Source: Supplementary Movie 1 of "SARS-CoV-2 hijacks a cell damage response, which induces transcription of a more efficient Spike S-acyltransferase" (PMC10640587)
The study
The authors compare two forms of ZDHHC20, Short and Long (Long has 67 extra amino acids at its N-terminus), including where each sits in the cell and how it traffics.

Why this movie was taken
It follows the Long form with the RUSH system in live, uninfected Vero E6 (green monkey) cells. The GFP-tagged reporter is held in the ER by a streptavidin-tagged hook; adding D-biotin (T0) releases it from the hook. Left: reporter (grey). Middle: Scarlet-Giantin, a Golgi marker (grey). Right: merge, reporter green and Giantin magenta. Spinning-disk confocal, one time point every 10 s for about 30 min; the printed clock runs from 00:00 to 29:50 min. Whether the first frame is just before or just after biotin addition is not stated. Scale bar 10 µm.

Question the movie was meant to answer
After biotin is added, where is the reporter over time, relative to the Golgi marker?

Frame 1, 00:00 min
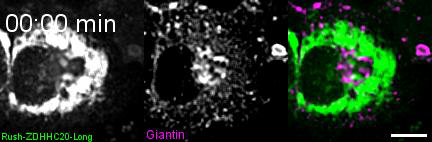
ZDHHC20 is a multi-pass membrane enzyme that attaches fatty acyl chains to cysteines of other proteins, including Spike, so the compartment it occupies decides which substrates it meets and when. Like other membrane proteins it is inserted at the ER. Cargo able to leave is normally packed into COPII carriers at exit sites and moved, largely along microtubules, to the Golgi beside the nucleus. Here the streptavidin hook holds the Long form in the ER. Biotin occupies the streptavidin and frees the reporter, so the cell is about to show whether Long's own sequence lets it leave, how fast, and whether it stops at the Golgi.

At the start the reporter is still in the ER: it fills a dense perinuclear network and outlines the nuclear edge, while the nucleus is nearly empty. Giantin, a Golgi membrane protein, marks a cluster of short elements beside the nucleus, plus scattered puncta that may be Golgi fragments, vesicles or background. The reporter surrounds this Golgi area but is largely missing from it, leaving a dark pocket. A few reporter patches border the pocket; they are probably ER threading between Golgi elements, though slight early leakage is possible. The ER signal is saturated, so modest early losses from it could go unseen.

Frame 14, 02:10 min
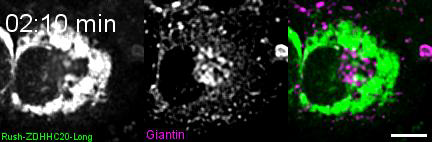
The Long form has not visibly left the ER in these first two minutes. The reporter still fills the same perinuclear network, the Golgi area it surrounds is as dark as before, and no reporter puncta can be followed moving from the ER toward it. A lag like this is expected even for cargo able to leave: biotin must enter the cell and reach the ER lumen to displace the reporter from streptavidin, and the freed protein must then diffuse to exit sites and be packed into carriers. In other RUSH experiments, clear Golgi filling usually takes several minutes or more, so this does not yet show that Long is retained. Saturation could also hide a small loss from the ER.

The reporter patches bordering the Golgi pocket stay in place without clearly brightening, which argues against them being newly arriving cargo; stable ER or a small pool that leaked earlier both still fit. The Giantin elements shift within their cluster, but the Golgi stays compact beside the nucleus, ready to receive cargo.

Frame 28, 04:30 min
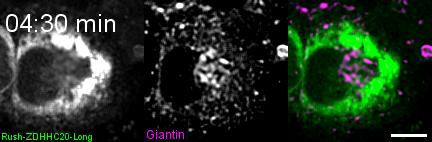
The Long form has started to come free of the hook, but it is spreading through the ER rather than leaving it. For more than a minute the reporter stays in dense perinuclear masses. Then, from about 03:40 to 04:30, the masses beside and below the nucleus loosen into a dimmer, more even signal that reaches further outward and fills in the nuclear rim, while those above and beyond the Golgi persist. The neighbouring cell changes at about the same time, and Giantin stays sharp, so biotin arrival explains this better than focus drift. Four-site streptavidin probably cross-linked the reporter into ER clusters, which biotin now undoes.

The Golgi has not filled: Giantin elements remain largely free of reporter. The patches near them fade along with the masses, favouring clustered ER over early leakage. My earlier description of the dense signal as ordinary ER network probably missed this clustering. Some exit could still be hidden by saturation.

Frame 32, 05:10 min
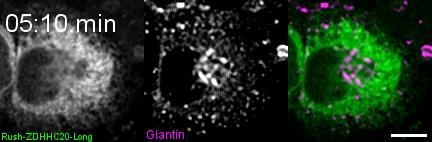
The Long form finishes coming out of its clusters and becomes a mobile ER membrane protein. The masses that persisted beyond the Golgi shrink at 04:40, mostly break up by 04:50 and are gone by 05:00, the one farthest from the nucleus lasting longest. Their reporter passes into a fine, fairly even meshwork that fills the perinuclear cytoplasm. Spreading over several micrometres in tens of seconds is about what diffusion through continuous ER membrane allows, without carriers. The abrupt collapse suggests that once biotin has broken enough streptavidin links, the remaining clusters fall apart together.

Long has still not visibly reached the Golgi. A faint haze extends into the pocket as it narrows, but it does not follow the Giantin elements, so it is more likely ER between or above them than delivered cargo. No distinct exit-site puncta stand out. With the saturated masses gone, later losses from the ER should be easier to see.

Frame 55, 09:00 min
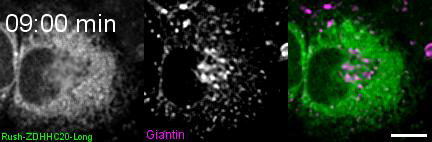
The freed Long form stays in the ER for nearly four more minutes, with no clear wave of export to the Golgi. The reporter still fills the perinuclear meshwork and traces the nuclear rim. It is redistributing rather than being lost: it dims by about a tenth beyond the Golgi, where it had been brightest, and rises by about as much below the nucleus and in the outer cytoplasm, while the total stays constant to within about 1%. Continued diffusion through the ER explains this without bleaching or exit.

The Golgi pocket gradually stands out less: the dark hollow on its far side shrinks between 06:30 and 07:40, and faint, patchy reporter lies among the Giantin elements. Those elements still look largely unmixed with reporter in the merge, so the patches are more likely intervening ER than a first Golgi pool. By 09:00 the reporter looks grainier, with a few bright spots near the cell border; these could be exit sites or carriers, but none can be followed to the Golgi. Giantin elements rearrange yet remain clustered. So release from the hook is no longer the obvious limit; packaging into COPII carriers may be slow.

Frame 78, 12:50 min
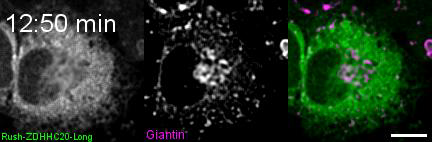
The Long form still sits in the ER, with no measurable share yet in the Golgi. The reporter continues to fill the perinuclear meshwork and nuclear rim with little overall loss (about 4%), so no synchronous wave has left. From about 11:00, and more clearly by 12:10–12:50, the Giantin elements nearest the nucleus turn paler in the merge. This is not delivery: the reporter on these elements does not brighten, its pattern does not follow them, and Giantin itself is fading, probably by bleaching, which pales the merge without any cargo arriving. The faint reporter patches and small dark gaps among the elements therefore fit ER lying between, above or below the Golgi.

The Golgi itself reorganises: separate Giantin elements on its nuclear side draw together into a rounded, partly ring-like group. Ongoing ribbon remodelling or a slight tilt through the focal plane would explain this, and it need not be caused by cargo. The bright reporter spots seen at 09:00 do not develop into traceable carriers, which weakens them as evidence of export.

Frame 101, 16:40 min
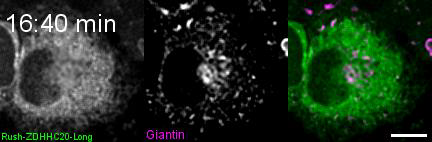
The Long form remains mainly an ER protein more than ten minutes after its clusters came apart, so its exit looks slow or limited rather than merely delayed by the hook. The reporter still fills the meshwork and traces the nuclear rim with no clear net loss. In the Golgi area it stays patchy and no brighter than the surrounding ER. The dark gaps there persist through 16:00 and look shallower only at 16:40, too late to tell filling from a small focal change. The reporter begins to follow the Giantin pattern only very weakly, so a small Golgi pool remains possible but unproven; inefficient COPII packaging or rapid return to the ER could each explain this.

The Golgi remains intact: its Giantin elements tighten, loosen and regroup beside the nucleus, so the gathering I noted by 12:50 was probably ongoing ribbon remodelling, not a lasting reorganisation. Giantin signal also faintly lines the nuclear rim, as it has since the first frame. It barely changed when the saturated reporter dissolved and has since faded while the reporter there has not, so some tagged Giantin in or near the ER explains it better than reporter bleed-through.

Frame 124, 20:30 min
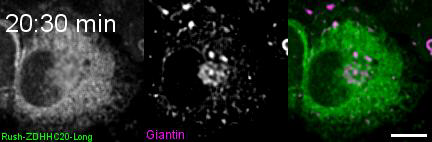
The Long form is still mainly in the ER, but the case for a small Golgi pool is slightly stronger. The reporter fills the meshwork and traces the nuclear rim with no clear loss. Beside the nucleus, the dark gaps among the Giantin elements have grown shallow, and by 19:50–20:30 a smooth reporter haze, unlike the grainy ER around it, roughly matches the main Giantin group. Slow delivery balanced by retrieval to the ER could produce this, but so could out-of-focus ER over a Golgi that has shifted in depth. The haze is no brighter than nearby ER, so Long is not yet clearly concentrated there.

The Golgi itself becomes more compact: elements on its far side draw in or leave the focal plane, giving a rounded group by 20:30. Two brighter Giantin elements separate from it. The one nearer the nucleus holds no more reporter than its surroundings; the other looks somewhat richer, partly because it borders a small dark spot. That spot is not new: it has marked the far edge of the Golgi since the pocket narrowed, and is probably a vesicle or droplet that excludes ER.

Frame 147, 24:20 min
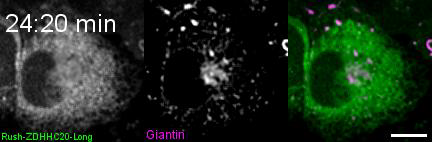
The Long form is still mostly in the ER, but a small share now appears to be reaching Golgi membrane. Nearly twenty minutes after its clusters dissolved, the reporter fills the meshwork and nuclear rim with no clear net loss, and no carriers can be followed to the Golgi. The smooth haze beside the nucleus persists and at 24:20 still roughly matches the main Giantin group, even though that group has changed shape. The reporter also begins to follow individual elements: the separated Giantin body nearer the nucleus, which held no extra reporter at 20:30, becomes about a tenth brighter in reporter than its flanks. Its Giantin signal does not rise, so bleed-through would not explain this. The amounts are small and the haze as a whole is hardly brighter than nearby ER, so overlying ER could still contribute. Weak export, or export balanced by retrieval, would fit.

The Golgi keeps remodelling: its rounded, ring-like group opens into elements radiating away from the nucleus. One of the two separated Giantin elements elongates and nears the main group around 21:50, while the other stays compact; both are still distinct at 24:20.

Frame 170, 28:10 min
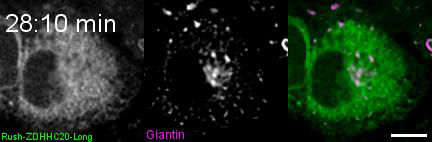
The Long form is still mostly an ER protein more than twenty minutes after its clusters dissolved, but the reporter now becomes locally enriched on the Golgi. It keeps filling the meshwork and nuclear rim without clear net loss, and no carriers can be followed. In the Golgi area the smooth haze breaks up by 28:10 into brighter patches and small dark gaps, and the patches increasingly coincide with Giantin elements. The two separated Giantin bodies show it best: by about 27–28 min each is roughly 30% brighter in reporter than its immediate surroundings, although its Giantin signal is unchanged. ER that happened to lie above or below would not be expected to track individual elements, so slow delivery to the Golgi, or to exit-site membranes tightly attached to it, is more likely. Export is still weak, or largely offset by retrieval; the extra N-terminus could be responsible, but only comparison with Short can test that.

The adjoining nuclear edge also turns partly grey, probably because ER overlies a sloping nucleus, so overlap in depth may add to the pale signal on that side. The Golgi ribbon keeps remodelling, its radiating elements regrouping into a rounded cluster with the two separated elements still beside it.

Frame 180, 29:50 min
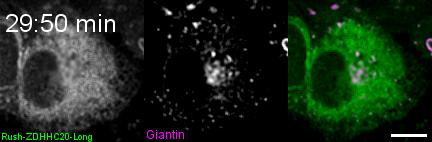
The Long form ends the movie still spread mainly through the ER, with a small, late enrichment on the Golgi. The reporter fills the perinuclear meshwork and traces the nuclear rim. Among the Giantin elements it is patchy because it follows them: the brightest central element and the two separated bodies remain roughly a quarter to a third brighter in reporter than their flanks, while small dark gaps lie between. This pattern has built up over several minutes and holds to 29:50, so a modest pool in Golgi or closely attached membranes explains it better than ER in depth. No carriers were seen delivering it.

The Golgi stays compact as its elements regroup, so gross Golgi loss is not what limits accumulation. Weak COPII packaging or fast COPI retrieval remain the likely causes, and this movie cannot separate them. In the companion movie labelled Short, the reporter also comes free at about 04–05 min but gathers in bright Golgi spots from about 08–09 min as its ER signal falls. Efficient export is therefore possible with this hook and reporter design, and the extra N-terminus probably slows it, provided the frame labels are right and these single cells are typical.

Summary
ZDHHC20-Long, a membrane acyltransferase, is held in the ER by a streptavidin hook until biotin displaces it. It can then exchange through the continuous ER and, if packaged by COPII, travel to the Golgi. At 00:00 the reporter fills dense, saturated perinuclear masses around a Golgi pocket that it largely avoids. Little changes through 02:10. Between about 03:40 and 05:00 the masses dissolve, and by 05:10 the reporter occupies a fine ER meshwork and the nuclear rim, probably because biotin undoes streptavidin cross-links. From then to 29:50 the reporter stays mainly in the ER; its total falls only about 12%, which bleaching could explain, and no carriers are traceable to the Golgi. Through 12:50 it shows no local match to the Giantin elements. A match then emerges slowly, and from about 21 min, most clearly after 27 min, the reporter becomes modestly enriched on individual Giantin elements. The Golgi remodels throughout but stays clustered beside the nucleus. The likely explanation is inefficient export or rapid retrieval, which the movie cannot separate.

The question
The reporter remains predominantly in the ER for the whole movie. It redistributes within the ER at about 03:40–05:00 and never leaves in a synchronous wave: compare 00:00, 05:10 and 29:50. A minor share probably does reach the Golgi late. One separated Giantin body has no more reporter than its flanks at 20:30, about a tenth more by 24:20 and about a third more by the end, while its Giantin signal stays level; the second body and the central element end up similarly enriched. That argues against bleed-through and chance ER overlap, although exit-site membranes attached to the Golgi cannot be excluded. Paler merge at 12:50 is not evidence of delivery, because Giantin was fading and the reporter there did not rise. In the companion movie labelled Short, release occurs at a similar time, but bright Golgi spots appear from about 08–09 min and the ER dims strongly. Long thus exits far less efficiently in this pair of cells. Early saturation could hide small losses, and the assignment rests on the frame labels, which agree with the supplementary list but not the main text.

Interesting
First, the clusters collapse abruptly after minutes of apparent stability, at a similar time in the neighbouring cell and in the Short movie. This points to the hook rather than to the Long form: streptavidin may cross-link the reporter into ER assemblies that fall apart past a threshold of broken links. I am confident of the collapse, moderately of the cause. Varying biotin dose and measuring FRAP before and after release would test it; an ER-membrane marker would show whether the ER itself reorganises.

Second, Long reaches Golgi elements so slowly that enrichment is clear only in the last minutes, while Short fills them within minutes of release. The extra N-terminus may weaken COPII packaging or promote retrieval. I am fairly confident of the difference, less of its cause, with one main cell per movie. Longer recording, more cells, N-terminal mutants and blocking COPI retrieval would separate these.

Third, Giantin signal faintly lines the nuclear rim from 00:00 and fades later. It barely changes when the saturated reporter dissolves, so some tagged Giantin may reside in or near the ER, perhaps through overexpression. Confidence is low; single-label controls and endogenous Giantin staining would decide.

